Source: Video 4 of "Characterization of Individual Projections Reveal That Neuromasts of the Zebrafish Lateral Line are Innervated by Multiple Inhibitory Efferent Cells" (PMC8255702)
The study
The authors label inhibitory efferent neurons, whose cell bodies lie in the hindbrain, in living zebrafish and map their projections to neuromasts, the hair-cell clusters of the lateral line that sense water flow. They also film axons growing along the posterior lateral line, which runs along the body.

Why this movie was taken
It is one of several higher-magnification time-lapses of the neuromast region, here apparently P8 and P9 at the end of the posterior lateral line. The fish is anaesthetised and mounted in agarose; its exact age is not stated for this movie. Cyan: sensory afferents, Tg(HGn39D), eGFP. Magenta: inhibitory efferents, Tg(dmrt3a:GAL4;UAS:tdTomato), labelled in a mosaic way, so not every efferent cell need be visible. Top panel: both channels; bottom panel: efferent channel only. Confocal, 63x glycerol objective; the clock runs from 00:00 to 07:55 (hh:mm), about 5 min per frame. Scale bar 20 µm.

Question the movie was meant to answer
How do inhibitory efferent processes behave over time, relative to the sensory afferents, around the neuromasts at the end of the line?

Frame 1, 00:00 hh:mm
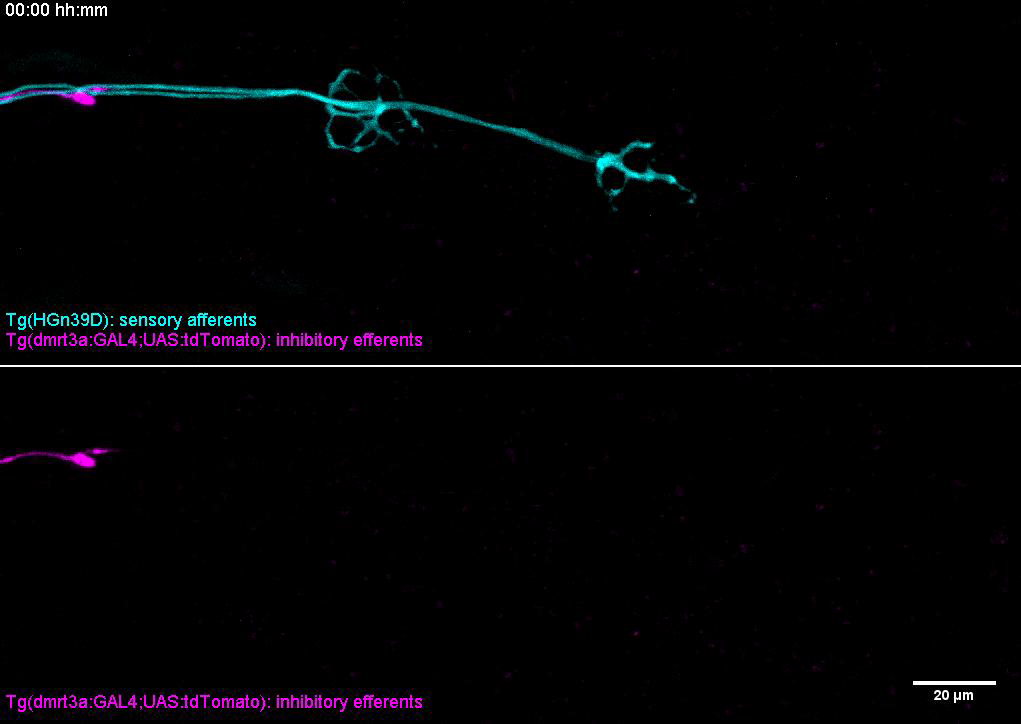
The posterior lateral line senses water flow through neuromasts, whose hair cells, unlabelled here, release glutamate onto afferent neurons with cell bodies in a ganglion behind the ear. Inhibitory efferents send axons the opposite way, from hindbrain to hair cells. In other work on larval zebrafish, they release acetylcholine during swimming and damp the hair cells, so the fish's own movement does not swamp its flow sense.

At the end of the line, the afferents have already reached both neuromasts, probably P8 and P9. Their HGn39D-labelled axons run as a thin bundle and open into looping, basket-like arbors, presumably wrapping the bases of hair cells; the arbor at the last neuromast is smaller and simpler. The labelled efferent lags behind: its tdTomato-filled axon follows the afferent bundle but ends roughly 50 µm short of the first arbor, in a swelling about 5 µm long with a fine process reaching ahead. This could be a growth cone using the afferents as a track, or a stationary varicosity; one frame cannot tell. Neither neuromast has visible efferent innervation, although mosaic labelling could hide other efferents. The movie can test whether this axon advances along the afferents and enters the neuromasts.

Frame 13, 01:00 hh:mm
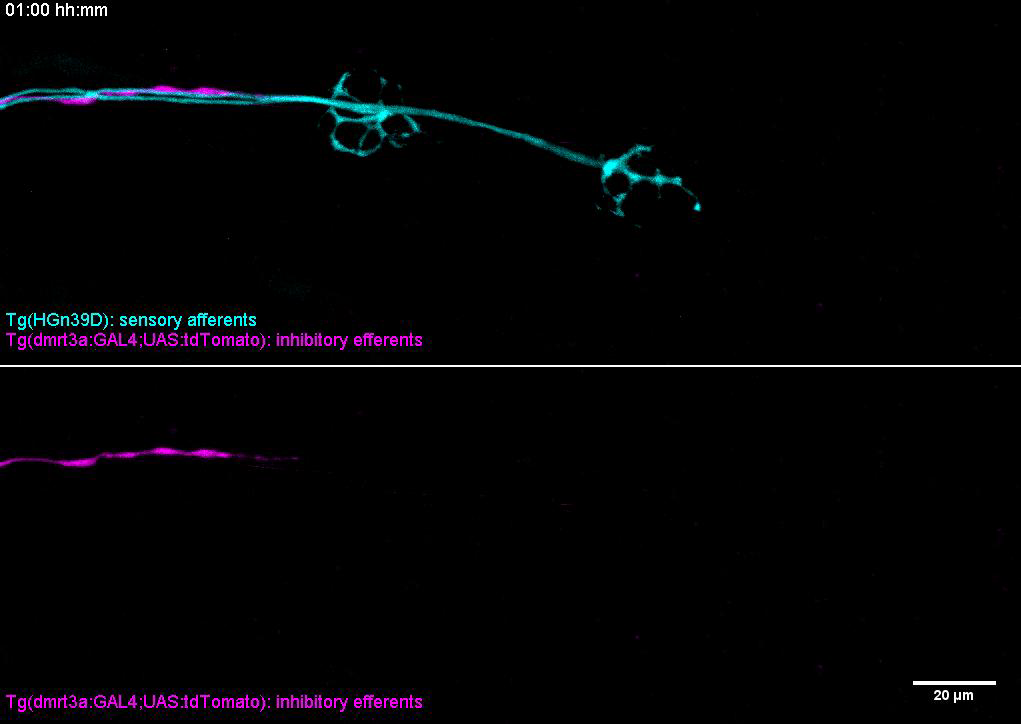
The efferent axon is growing: its tip extends about 40-45 µm along the afferent bundle in an hour and now lies less than 10 µm from the first neuromast's arbor. That settles the earlier question in favour of an advancing axon. The filled axon barely moves in the first 15-20 minutes; then a faint, fine process repeatedly probes ahead and thicker tdTomato-filled axon follows, as expected if actin-driven protrusion leads and microtubules and cytoplasm then fill the new shaft.

The original swelling stays roughly in place and slims while new swellings form further along. Probably it held cytoplasm or membrane that moved into the growing axon, so the swelling itself was not the advancing tip. The axon stays against the afferents without visible side branches, consistent with afferents serving as a track, although unlabelled glia or other cells along the nerve could also guide it.

The afferent arbors remodel their fine twigs but keep their overall layout; neither shows labelled efferent contact yet.

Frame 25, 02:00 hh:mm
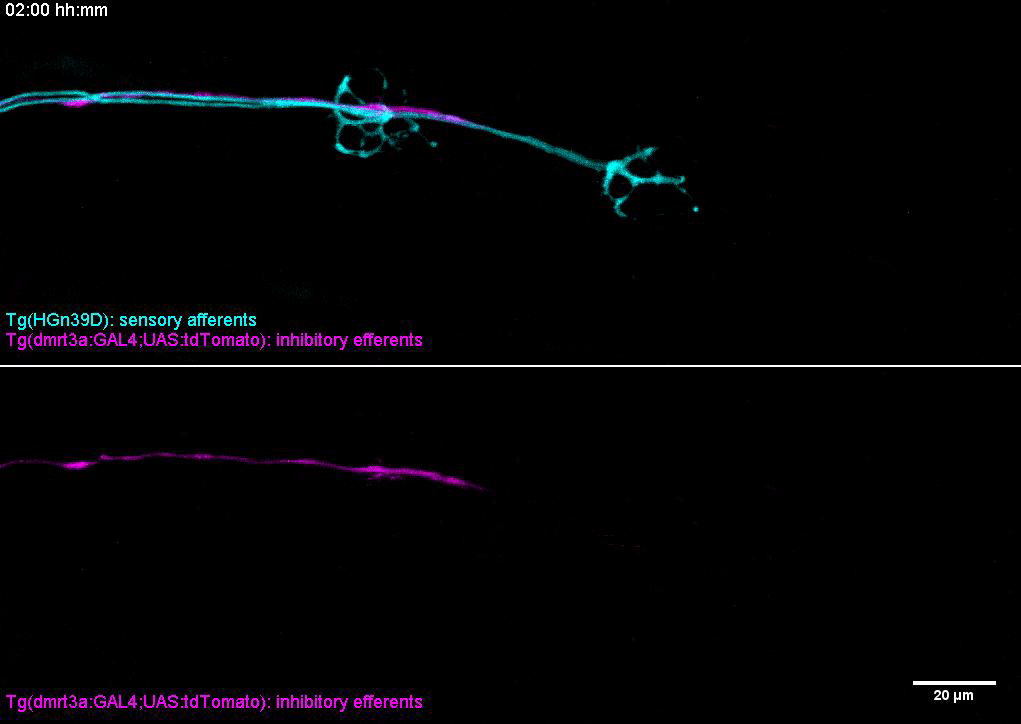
The efferent axon grows past the first neuromast and continues toward the last one, so it treats the first as a place to pass through, at least for its leading tip. It adds about 45-50 µm in this hour, much like the hour before, but unevenly: advance slows to a few µm per 10 minutes as the tip crosses the arbor's base, then speeds up beyond it. The slowing could reflect sampling of local target cues, though one crossing cannot separate that from ordinary stop-and-go growth. The tip now lies roughly 30 µm short of the last arbor, still against the afferents.

Next to the first arbor, the axon now shows short, fine processes off its shaft. These may be early interstitial branches, but they do not reach into the afferent loops, and synapses cannot be inferred.

The intermediate swellings slim as the thickest stretch shifts toward the tip, supporting forward movement of cytoplasm or membrane; the original swelling persists. The first afferent arbor extends a short, bulb-tipped twig.

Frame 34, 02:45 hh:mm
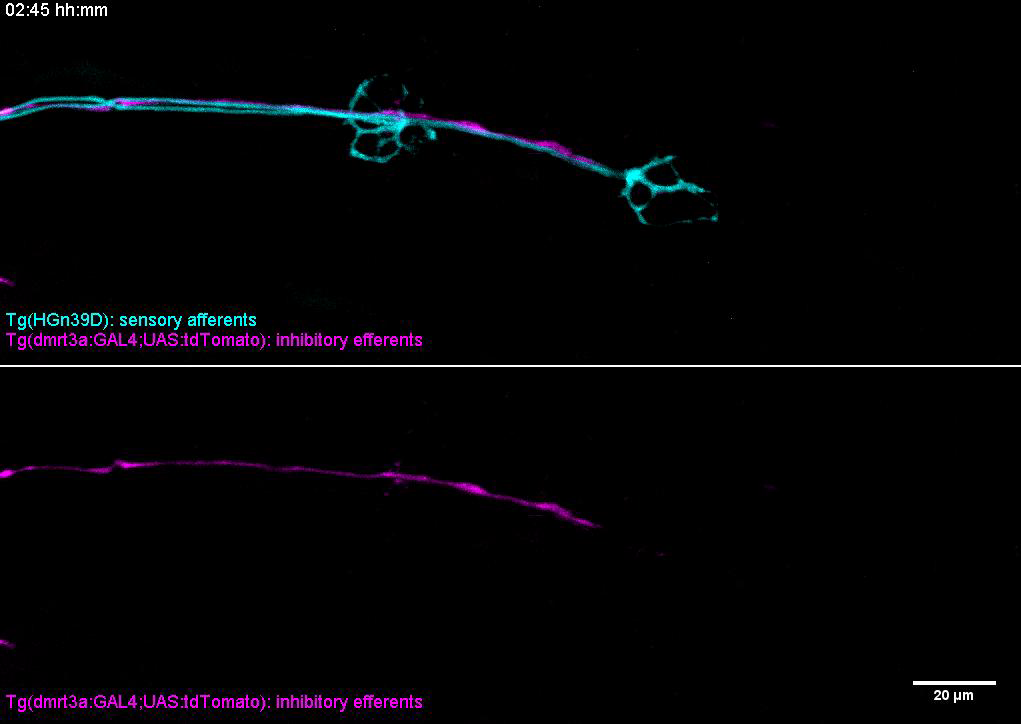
The efferent axon has almost reached the last neuromast: its tip closes from about 30 to 7-8 µm of the arbor's base, still against the afferents. After correcting for tissue shift, it gains roughly 22 µm in 45 minutes, mostly in the first 20. Slowing near this second target echoes the first crossing and may reflect local cues, although stop-and-go growth remains possible.

Behind the tip, the thickened axon resolves into two swellings, probably cytoplasm or membrane moving unevenly into new shaft. The original swelling thins away and a bright one appears just beyond the afferent crossing, so that material was probably mobile.

Beside the first neuromast, collaterals are already starting while the leading tip is still travelling: one bulb-tipped process holds at about 3 µm, and by 02:45 another on the opposite side reaches about 4.5 µm from the shaft, to the nearest lower afferent loop, and ends in a small bead. They could be exploratory filopodia or nascent branches, and they have not yet spread into an arbor.

The last neuromast's afferents extend fine twigs that nearly close new loops, so the efferent approaches a target whose sensory innervation is still remodeling. The first arbor's bulb-tipped twig shortens.

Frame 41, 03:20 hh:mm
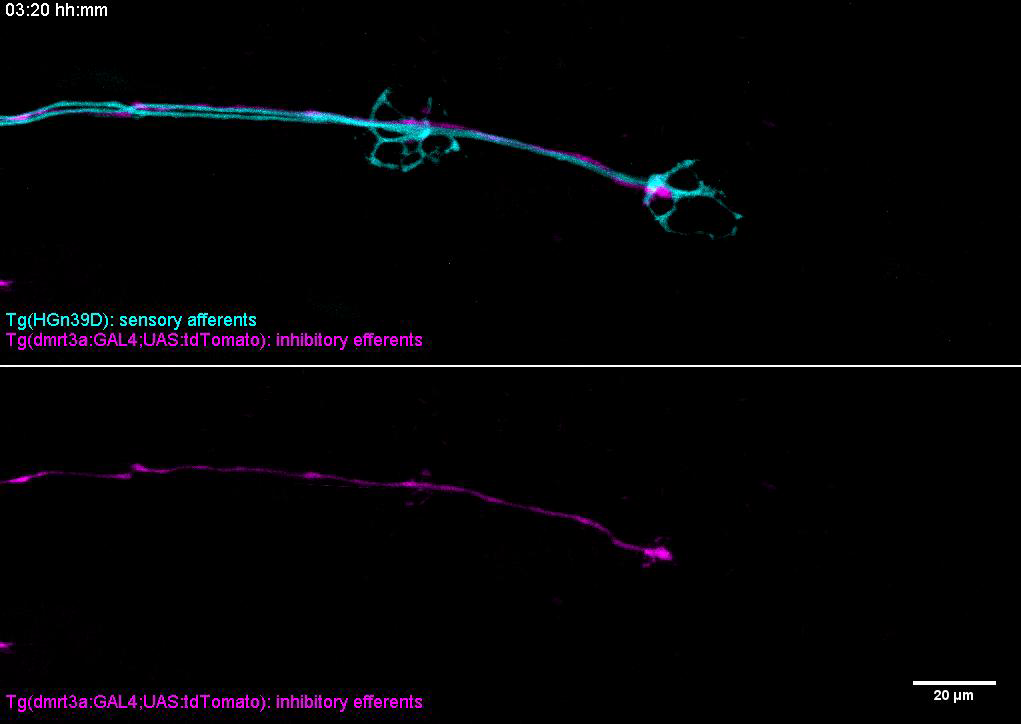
The efferent axon reaches the last neuromast and changes from elongating to spreading. After slow progress until about 03:00, its tip crosses the remaining gap within 10 minutes and enters the base of the afferent arbor, passing from one flank of the bundle to the other just before arrival. Forward growth then nearly stops, about 4 µm past the arbor's base, while the tip becomes a compact, bright swelling with short processes, some beside the smallest afferent loop. This fits a growth cone pausing at its target and sampling, probably through local cues from hair cells, support cells or afferents; synapse formation cannot be judged.

As the terminal fills, the two swellings behind it slim, strengthening the idea that mobile cytoplasm or membrane supplies the tip.

At the first neuromast, fine efferent processes persist, and one now lies beside a short afferent twig, though no arbor has formed. Afferent twigs keep remodeling: the first arbor's upper loop opens, while the last arbor's large loop looks more complete.

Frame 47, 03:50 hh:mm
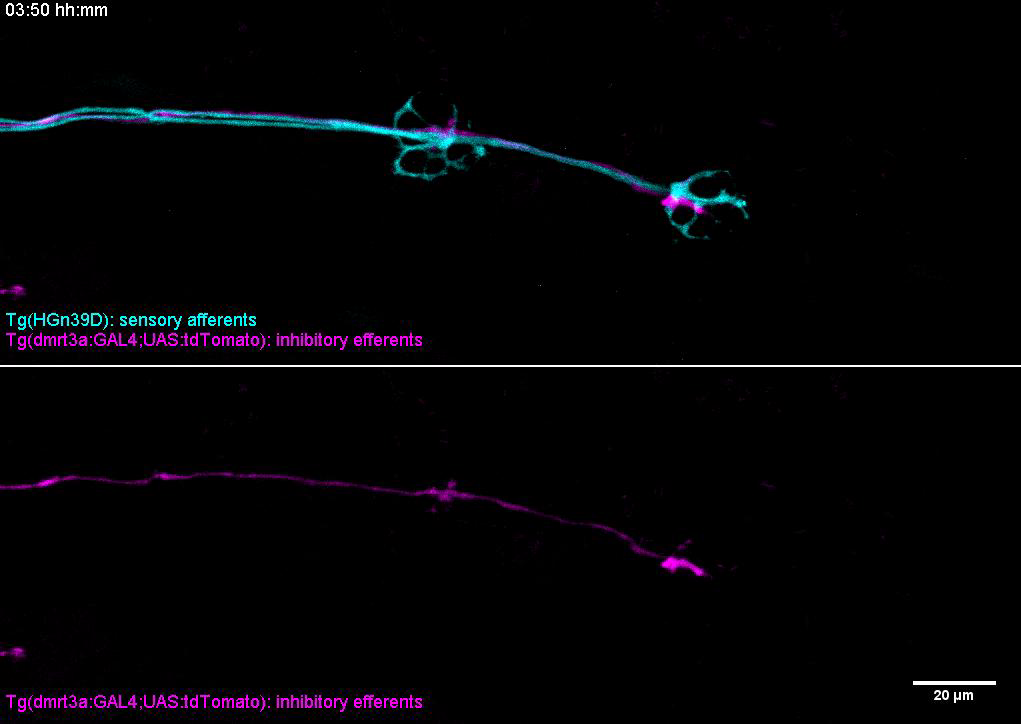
The efferent axon has left its pause and is moving into the last neuromast. After correcting for tissue shift, its tip gains about 4 µm, roughly doubling its reach past the arbor's base. Most of this comes by about 03:35, when the compact swelling becomes a thick base with a blunt finger lying along the smallest afferent loop. This is slower than its growth along the nerve and fits a growth cone consolidating one favoured protrusion, perhaps using the loop as a scaffold or following cues from unlabelled hair or support cells. A faint, fine process beside the base suggests that it still samples elsewhere.

At the first neuromast, the short efferent processes form a brighter, thicker cluster, with one still beside the upward afferent twig. They are probably nascent collaterals being stabilised, though no arbor has spread.

The last neuromast's afferents keep remodeling: the thin strand closing the upper loop comes and goes, leaving a gap by about 03:45, while the large loop loses its distal side, perhaps by twig retraction or by leaving the imaged depth. Its completeness at 03:20 was therefore temporary.

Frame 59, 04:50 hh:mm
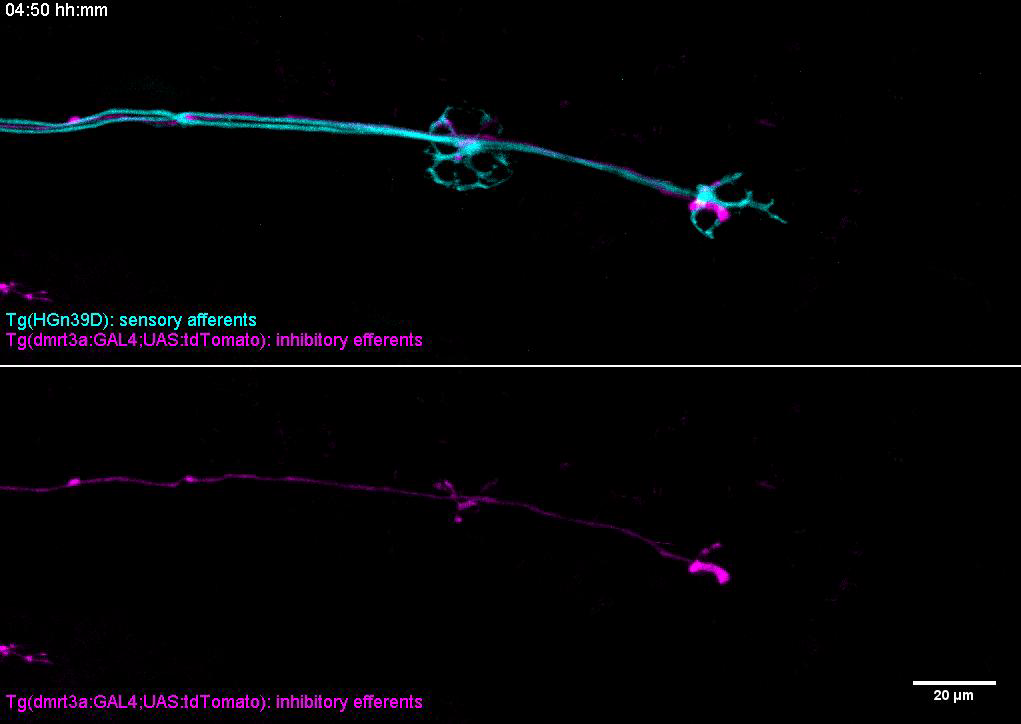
The efferent axon shifts from elongating to building terminals, now at both neuromasts. At the last one, the tip gains no lasting length once tissue shift is removed, but the finger becomes a thick hook with a blunt end, still along the smallest afferent loop. Faint, fine tdTomato strands come and go up to about 8 µm beyond it until about 04:25, probably filopodia that probe and withdraw, though they are close to the detection limit. The growth cone has probably stalled and is filling with cytoplasm and membrane. The fine side process noted at 03:50 persists, now beaded along the upper afferent twig, so it may be a second branch.

At the first neuromast, one collateral lengthens to about 6.5 µm by 04:10, and from about 04:30 a new one grows along an upper afferent strand, so a few thin, bulb-tipped branches diverge on both sides of the bundle. This strengthens the interstitial-branch reading: one axon is probably supplying both neuromasts, arborising after its leading tip has passed. Synapses still cannot be judged.

The last neuromast's afferents lose most of the two larger loops and extend a forked distal twig, while the loop beside the efferent persists. Contact might stabilise it, but one example cannot show this. The first arbor's loops become more complete.

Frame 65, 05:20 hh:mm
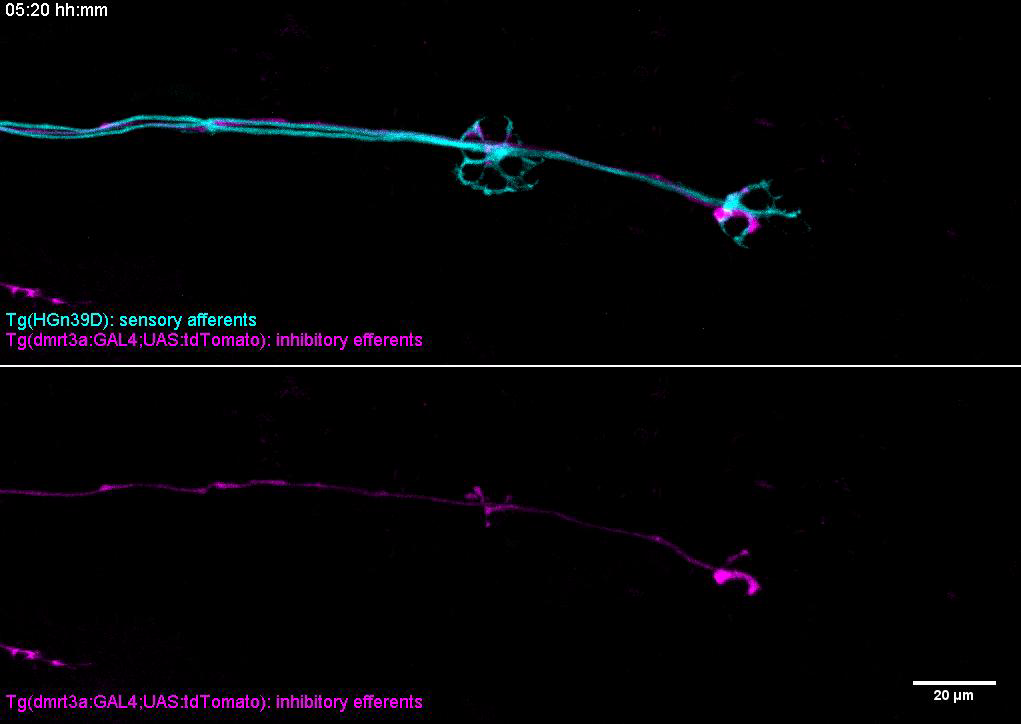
The efferent axon is now refining its terminals. At the last neuromast, the hook gains at most 1-2 µm after correcting for tissue shift. Its middle narrows, leaving a swollen base and a bulbous end that still follow the smallest afferent loop. Probably material filling the stalled growth cone is sorting into varicosity-like swellings, although these are not proof of synapses. The side process along the upper afferent twig neither lengthens nor withdraws, so a second branch remains likely.

At the first neuromast, one collateral shortens while the one on the opposite side of the same upper afferent loop stays thick and bulb-tipped. This suggests trial and error, and that lying beside an afferent does not by itself secure a branch. Older shaft swellings spread out and a small one forms before the last neuromast, consistent with continued movement of material.

The afferents also keep remodeling: the first arbor's upper loop reopens by about 05:05, while the last arbor's distal fork shortens and its upper loop partly re-forms.

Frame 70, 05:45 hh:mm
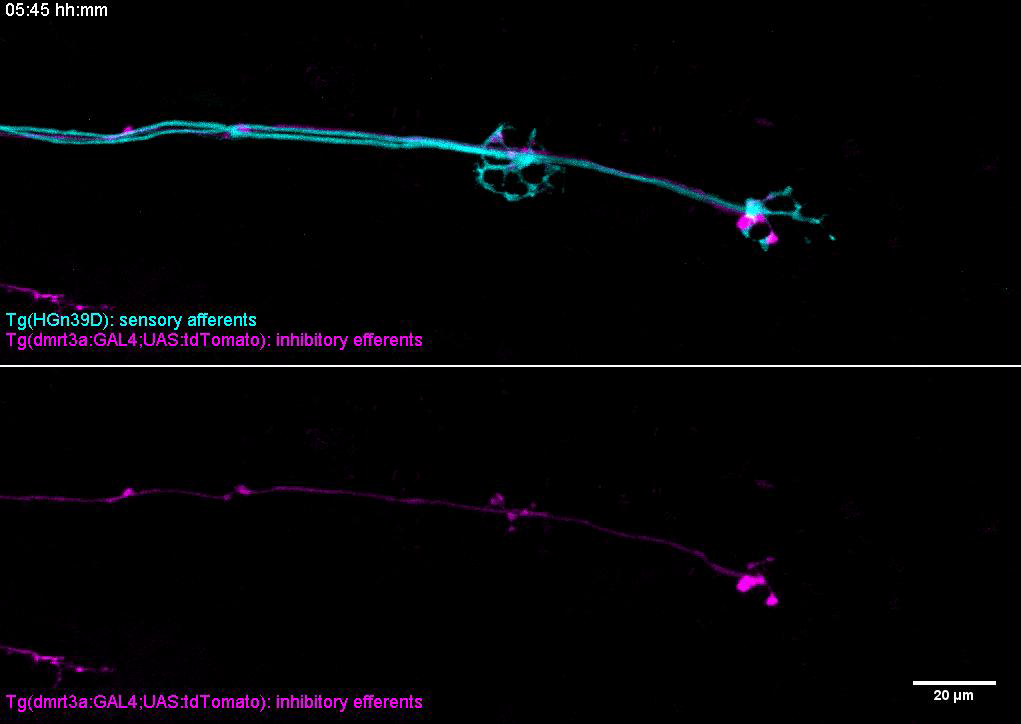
The efferent axon is still reshaping its terminal at the last neuromast. The hook stays thick until about 05:35, then by 05:40 its middle thins to a faint neck, leaving a large, lobed base and a round bulb on the smallest afferent loop. After correcting for tissue shift, the bulb lies only about 2 µm further along the loop, so the main event is redistribution of contents, not growth. Probably the cytoskeleton narrows the neck while cytoplasm and membrane collect on either side, a step toward boutons, although no synaptic marker shows this.

Two shaft swellings also condense into rounder beads. Beading can signal axon stress, but the shaft stays continuous and the terminals persist, so ordinary transport remains likely.

At the first neuromast, the collaterals keep their positions but become thin with beaded ends, and the side process at the last neuromast thins without withdrawing. The last neuromast's distal afferent twig now ends in faint, separated spots, probably joined by strands too thin to resolve or fragmenting.

A second tdTomato-labelled process, about 40 µm from this nerve, has been carried into view mainly by tissue shift and now shows a short side branch. It follows no HGn39D-labelled afferent, so it need not be a lateral line efferent; dmrt3a lines also label spinal interneurons in other work [PMC8733252].

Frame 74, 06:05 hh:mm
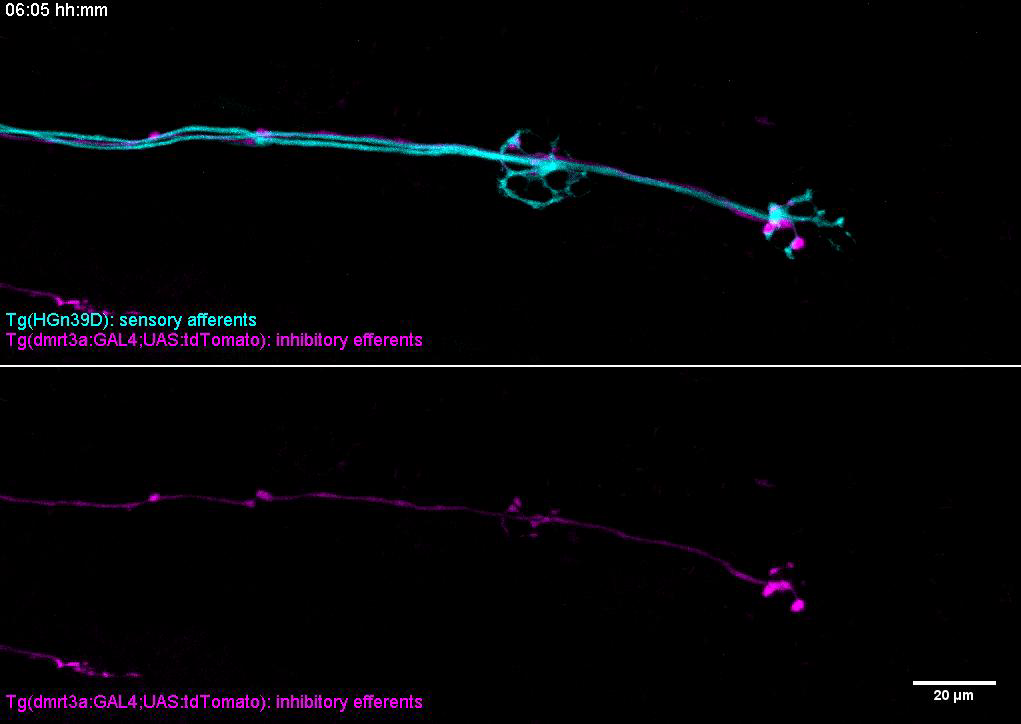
The efferent axon is still reshaping its terminals rather than growing. At the last neuromast, the bulb stays within about 1 µm of its position relative to the afferent base and keeps its thin neck, while the lobed base shrinks and splits into smaller lumps. The side process breaks up into separate bright beads without extending. Contents are probably still being moved into bouton-like swellings, with some leaving the base, although branch pruning could look similar.

The smallest afferent loop opens from about 05:55: its proximal side disappears, leaving a short twig beside the efferent bulb. Unless that strand left the imaged depth, this weakens the earlier idea that efferent contact stabilises the loop. The bulb persists, so it does not need an intact loop.

At the first neuromast, the beaded collaterals hold their positions, and a faint efferent process now follows the near side of the lower afferent loops, possibly a new probe. The shaft beads barely move, so their contents are probably parked for now.

